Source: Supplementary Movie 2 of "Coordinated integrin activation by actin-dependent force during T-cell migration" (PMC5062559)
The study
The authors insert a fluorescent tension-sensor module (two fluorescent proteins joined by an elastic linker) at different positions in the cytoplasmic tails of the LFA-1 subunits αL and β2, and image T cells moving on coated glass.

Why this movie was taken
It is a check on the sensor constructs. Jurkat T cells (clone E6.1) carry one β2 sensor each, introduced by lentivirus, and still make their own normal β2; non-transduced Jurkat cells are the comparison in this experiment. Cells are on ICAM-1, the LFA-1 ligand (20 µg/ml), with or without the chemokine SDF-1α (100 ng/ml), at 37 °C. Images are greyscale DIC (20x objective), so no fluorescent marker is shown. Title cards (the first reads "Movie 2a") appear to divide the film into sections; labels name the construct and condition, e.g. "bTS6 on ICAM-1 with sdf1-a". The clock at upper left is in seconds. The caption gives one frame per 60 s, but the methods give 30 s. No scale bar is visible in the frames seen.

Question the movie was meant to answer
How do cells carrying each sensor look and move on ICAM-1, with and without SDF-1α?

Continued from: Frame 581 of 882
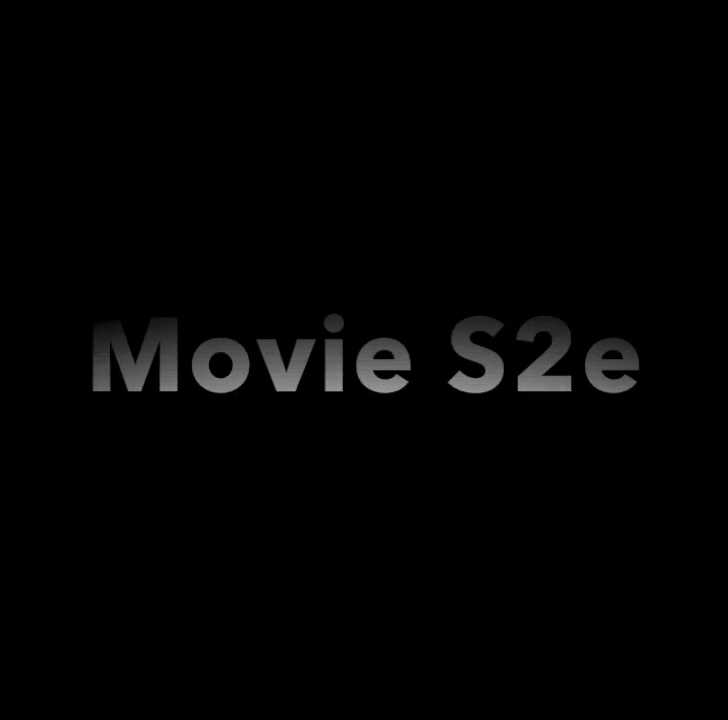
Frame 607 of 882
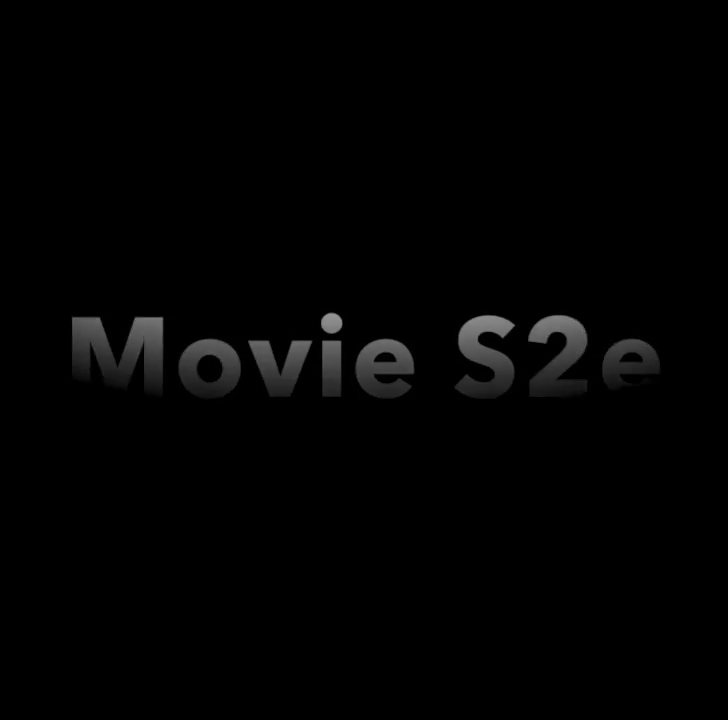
The T cells are out of view while the "Movie S2e" card fills this interval and begins to fade, so nothing new is learned about their grip or motility, and the next construct and condition remain unknown until a label appears.

If a second β2 sensor follows, probably bTS6, it can help explain why bTS5 cells looked livelier than non-transduced ones. Similar liveliness would point towards a shared cause, such as extra β2 or the transduced culture, though both insertions could also favour active LFA-1. Baseline-like behaviour would make an effect particular to bTS5 more plausible, but differences in expression or culture could produce it too. Cells that protrude yet barely move with SDF-1α would raise the possibility that sensor-bearing β2 competes with normal β2 for αL and weakens the talin–actin link.

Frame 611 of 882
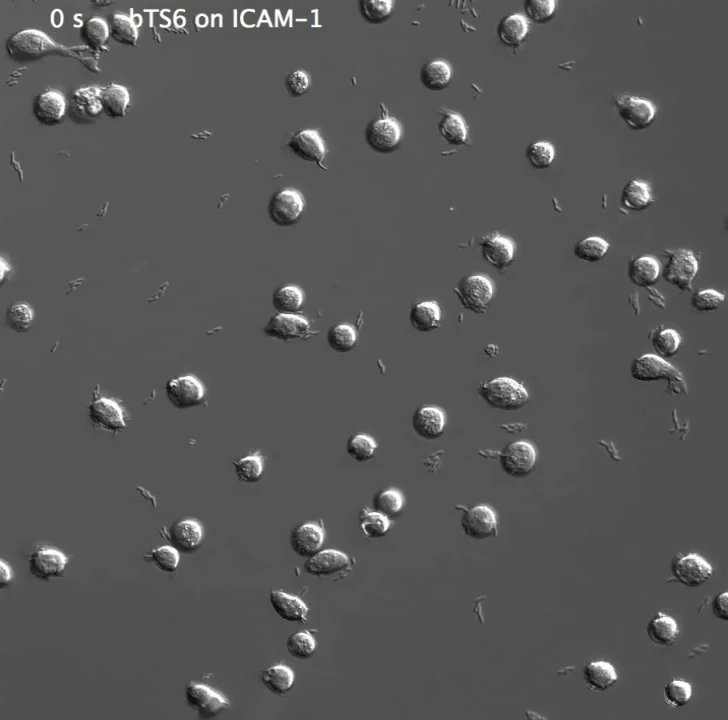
The T cells carrying the second β2 sensor, bTS6, begin on ICAM-1 without chemokine in a mixed state: many are round and tall, but a sizeable minority are spindle-shaped, angular or tailed. This resembles bTS5 at its chemokine-free start more than the non-transduced baseline, so a shared cause, such as extra β2 or culture conditions, gains some support. One cell at the upper left has a thin, forked tail longer than its body. It could be a rear held at adhesion sites while actomyosin contracts the rest, or a free projection like the upward-pointing uropod of migrating T cells (PMC2994845). Following its tip and body will show which.

The rods are now more plentiful, similar in size and often packed side by side or end to end, so bacteria are likely. Several rods lie against cell edges, so some "spikes" here, and perhaps in the earlier records, may be attached rods rather than actin protrusions. Bacterial products could also stimulate the T cells. Motility cannot yet be judged.

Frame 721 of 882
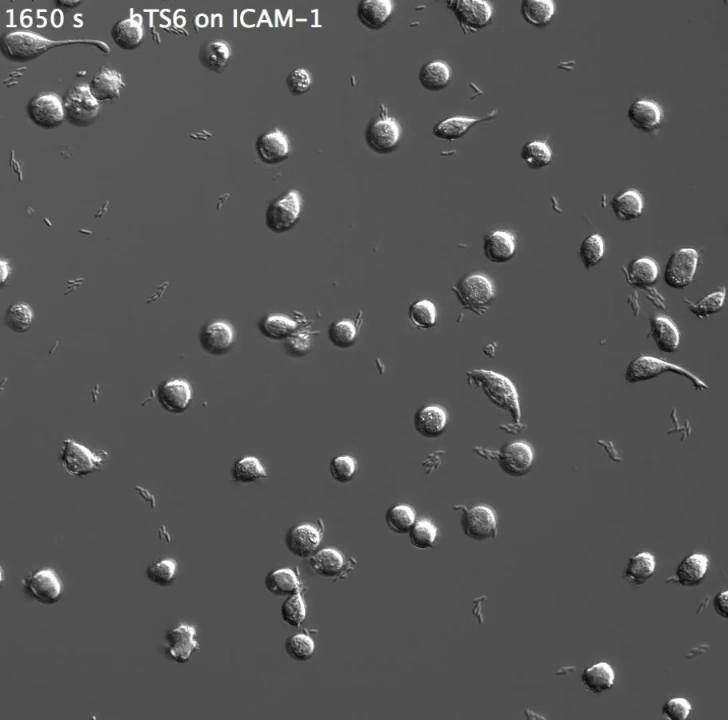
The bTS6 cells are nearly stationary without chemokine, less mobile than either chemokine-free bTS5 or non-transduced cells: a typical cell moves under a tenth of its diameter in 300 s, and most positions are unchanged at the end. Firm grip without release, little protrusive force or poor polarity could each cause this.

A few cells grow long tails while their bodies stay put. The upper-left tail changes from forked to a smooth single shaft whose end creeps outward. A right-hand cell replaces ragged short forks with a similar tail, its tip moving away from a still body. At the top, a cell grows a stalk that swings through about a right angle by 1,650 s. Such tails cannot simply be rears left behind on fixed LFA-1 anchors; they are more like extending or free projections, perhaps uropod-like.

Other cells do move: a left-hand cell elongates by 810 s, rounds by 1,380 s, then becomes angular again, and a compact cell near the bottom creeps about three diameters. Two smooth round cells and a granular one drift the same way in the first 700 s, probably carried by fluid; one then stops dead, as if newly caught on the glass.

Single rods also arrive, and one pivots on the spot after settling, as bacteria landing from the medium would. One apparent spike at 0 s remained on the glass as rods after its cell left, confirming that some spikes are not protrusions.

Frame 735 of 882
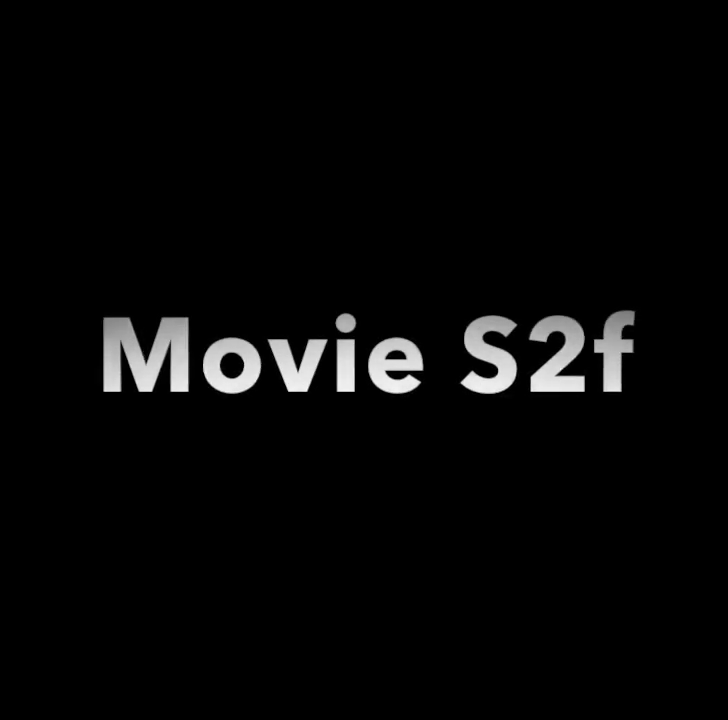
The bTS6 cells show two kinds of behaviour as their chemokine-free record ends at 1,770 s: most, including the tailed ones, stay where they are, while a few reshape within 30 s. Near the lower left, a lobed cell draws in by 1,680 s, pushes out soft, out-of-focus lobes by 1,710 s and is oblong by 1,770 s. Such lobes are probably blebs, driven out by cortical contraction above the glass, so they would give little LFA-1 traction.

Some activity does produce displacement. A touching pair below centre shifts together by most of a cell width towards a third, nearly still cell, its lower member becoming ragged and pointed, and a compact lower-left cell creeps nearly one diameter. The long tails at the upper left, top and right are all kept, and none pulls its cell along, so they do not act as either a front or a rear in transit.

"Movie S2f" follows; its cells and condition are not yet shown. If it is bTS6 with SDF-1α, whether these nearly still cells start to move would be a useful test.

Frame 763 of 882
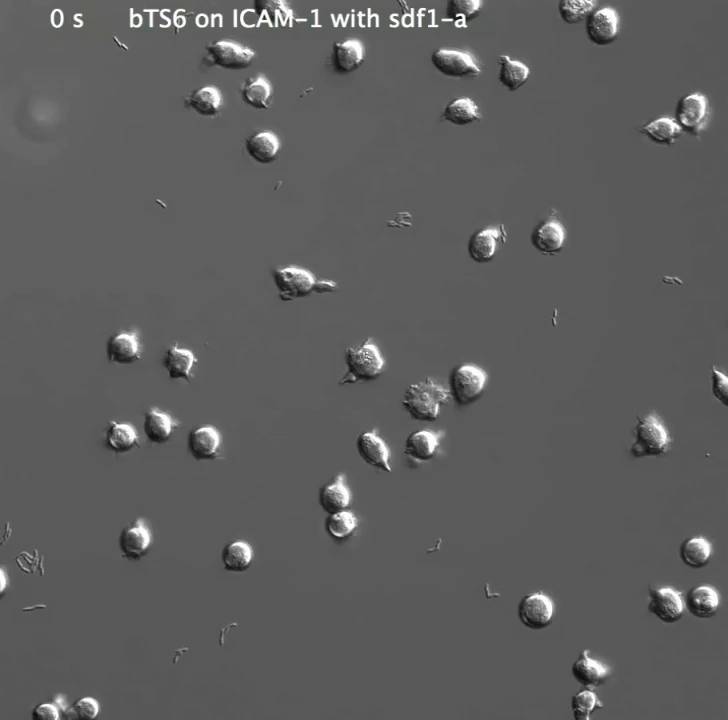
The bTS6 cells, now with SDF-1α, already have active cortices at 0 s: most carry a short point, knob or tapered end, so CXCR4 signalling has probably driven local actin protrusion with this sensor present too. Bodies stay mostly round and tall, with fewer drawn-out, sharp-cornered shapes than bTS5 cells had at the same stage. That could mean weaker grip or simply less time in chemokine. Some extensions are soft and out of focus, so they probably rise off the glass and give LFA-1 no ICAM-1 to pull on.

No tail is as long as those that grew without chemokine. Chemokine may favour movement over tail growth, but this is a different field, so only following tails over time can test it. The longest, a knobbed stalk left of centre, may include attached rods, which recur here in pairs and chains, again suggesting bacteria.

One frilled, granular, low-relief cell near the centre could be spreading on ICAM-1 or dying. Motility cannot be judged yet.

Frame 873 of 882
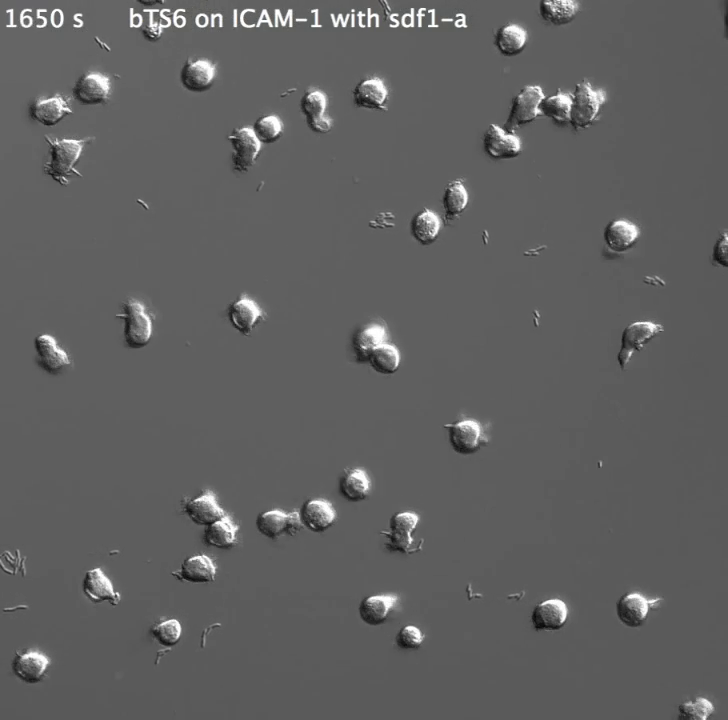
The bTS6 cells turn SDF-1α signalling into real displacement, so this sensor does not block cycles of grip and release. A typical cell now covers about 0.6 of its diameter in 300 s, against under 0.1 without chemokine, and matches bTS5 cells in SDF-1α. The near-stillness without chemokine was therefore not a fixed inability to move. Sharp-cornered, spread cells are already more common by 270 s, so the mostly round start probably reflected early exposure to chemokine rather than weak grip. Most neighbourhoods reshuffle by 1,650 s while the rods keep their spacing, which excludes bulk flow.

A tail is also pulled in during movement: one left-hand cell stretches a long tail behind a broad, ragged front from about 690 s, keeps it to 810 s, loses it by 870 s, and ends over three diameters from its 570 s position. Stronger actomyosin contraction under CXCR4 signalling may free LFA-1 at such a rear, though endogenous β2 may contribute.

Many cells end round but spiked or lobed. A central pair stays together from 1,110 s, each member blurring in turn as it probably lifts off the glass. The frilled cell's original site is empty, so it probably was not a fixed, dying body.

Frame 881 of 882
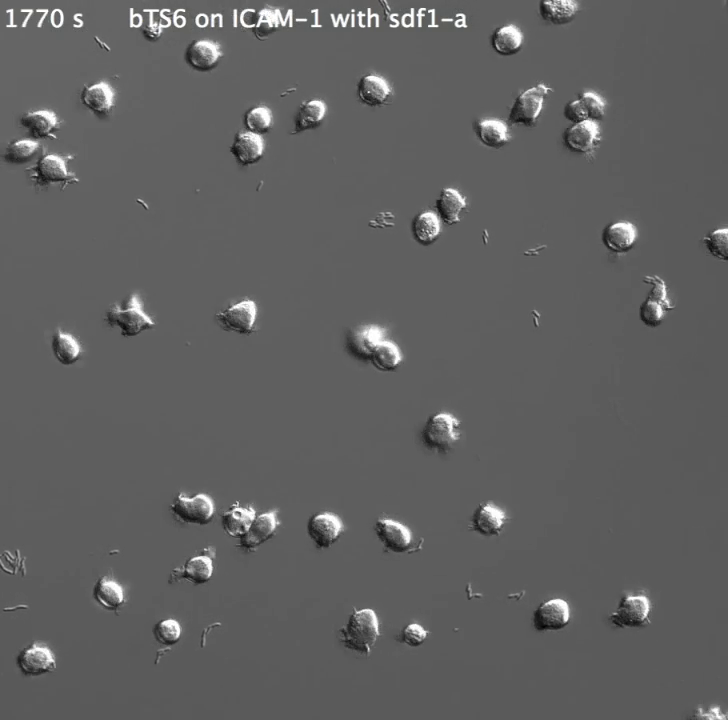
The bTS6 cells keep gripping, releasing and reshaping under SDF-1α up to the end of the record. At the right, a curved cell pulls in its tail by 1,710 s, becomes triangular and moves about a diameter. By 1,770 s it is a small body with a stalk among the rods it reached, which shift as it meets them. This again suggests contraction can free an adhesive tail quickly. The upper-right group of touching cells breaks up, while at the upper left an entering cell joins two others. A lower-centre cell replaces its out-of-focus lobe with a broader, ragged body, probably bringing more membrane onto ICAM-1.

One compact cell passes a neighbour and travels about four diameters in 120 s, while those around it barely shift; it may be weakly attached and carried by fluid rather than crawling.

Overall, neither β2 sensor abolishes shape change or motility, but endogenous β2 means the movie cannot show that the sensor subunit bears the load.

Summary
T cells crawl on ICAM-1 when actin pushes out the edge, talin-linked LFA-1 turns actin flow into traction, and contraction frees the rear. SDF-1α, from other work, promotes these steps through CXCR4. Six separate recordings (1,470 s for non-transduced and 1,620 s for bTS5 cells without chemokine, 1,770 s for the rest) show these Jurkat cells using the cycle in bouts, with no lasting broad front visible. Non-transduced cells without chemokine were mostly round and still, but a lobed minority crept several diameters. With SDF-1α, more cells elongated, crept and rounded up again. bTS5 cells reshaped more without chemokine yet travelled no further than that baseline; with it, they were angular at 0 s and had reshuffled by 1,650 s. Chemokine-free bTS6 cells were almost stationary, and a few grew long tails. With SDF-1α, they began mostly round, had more spread shapes by 270 s and reshuffled by 1,650 s. Grip and release probably alternated, but DIC does not show LFA-1 or force.

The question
The movie answers partly. A typical cell's displacement over 300 s rose with SDF-1α in all three lines: from about 0.3 to 0.5 cell diameters in non-transduced cells (frames 33–131, 165–283), 0.3 to 0.6 in bTS5 (317–425, 459–577) and under 0.1 to 0.6 in bTS6 (611–729, 763–881). With chemokine, both sensor lines are thus at least as mobile as non-transduced cells, so neither has a gross loss of motility. Without it, bTS5 resembles the baseline in distance and bTS6 falls below it. Subtle defects or gains cannot be judged: there is one field per condition, sensor expression is unknown, and endogenous β2 could carry the load. Thin spread sheets, which close-up actin movies of this study show in selected cells, may be missed at this magnification. Only β2 sensors appear, so αL sensors are untested here.

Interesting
Rod-shaped bodies lie near cells in all six recordings, including chemokine-free non-transduced cells (frame 33), and are most plentiful with chemokine-free bTS6 (611), where single rods settle during the record. Their equal size and end-to-end packing make bacteria likely, though none clearly swam or grew. They could stimulate T cells and mimic spikes. Gram or DNA staining, 16S PCR and repeats in clean cultures would test this.

Chemokine-free bTS6 cells were much stiller than the other lines, yet moved normally with SDF-1α. The insertion could make movement more dependent on CXCR4 signalling, but a firmer-sticking or less healthy culture, or the many rods, could explain it; confidence is low, with one field each. Adding SDF-1α during imaging, and comparing β2-knockout cells rescued with normal or sensor β2 at matched expression, would test this.

A few of those still cells grew tails over up to 1,770 s whose tips moved outward or swung round, so they were not simply rears stuck to ICAM-1. They may be uropod-like projections, which in other T cells are raised off the glass (PMC2994845), or slow protrusions. Imaging the contact zone by reflection or TIRF, with uropod and LFA-1 markers, would separate these.

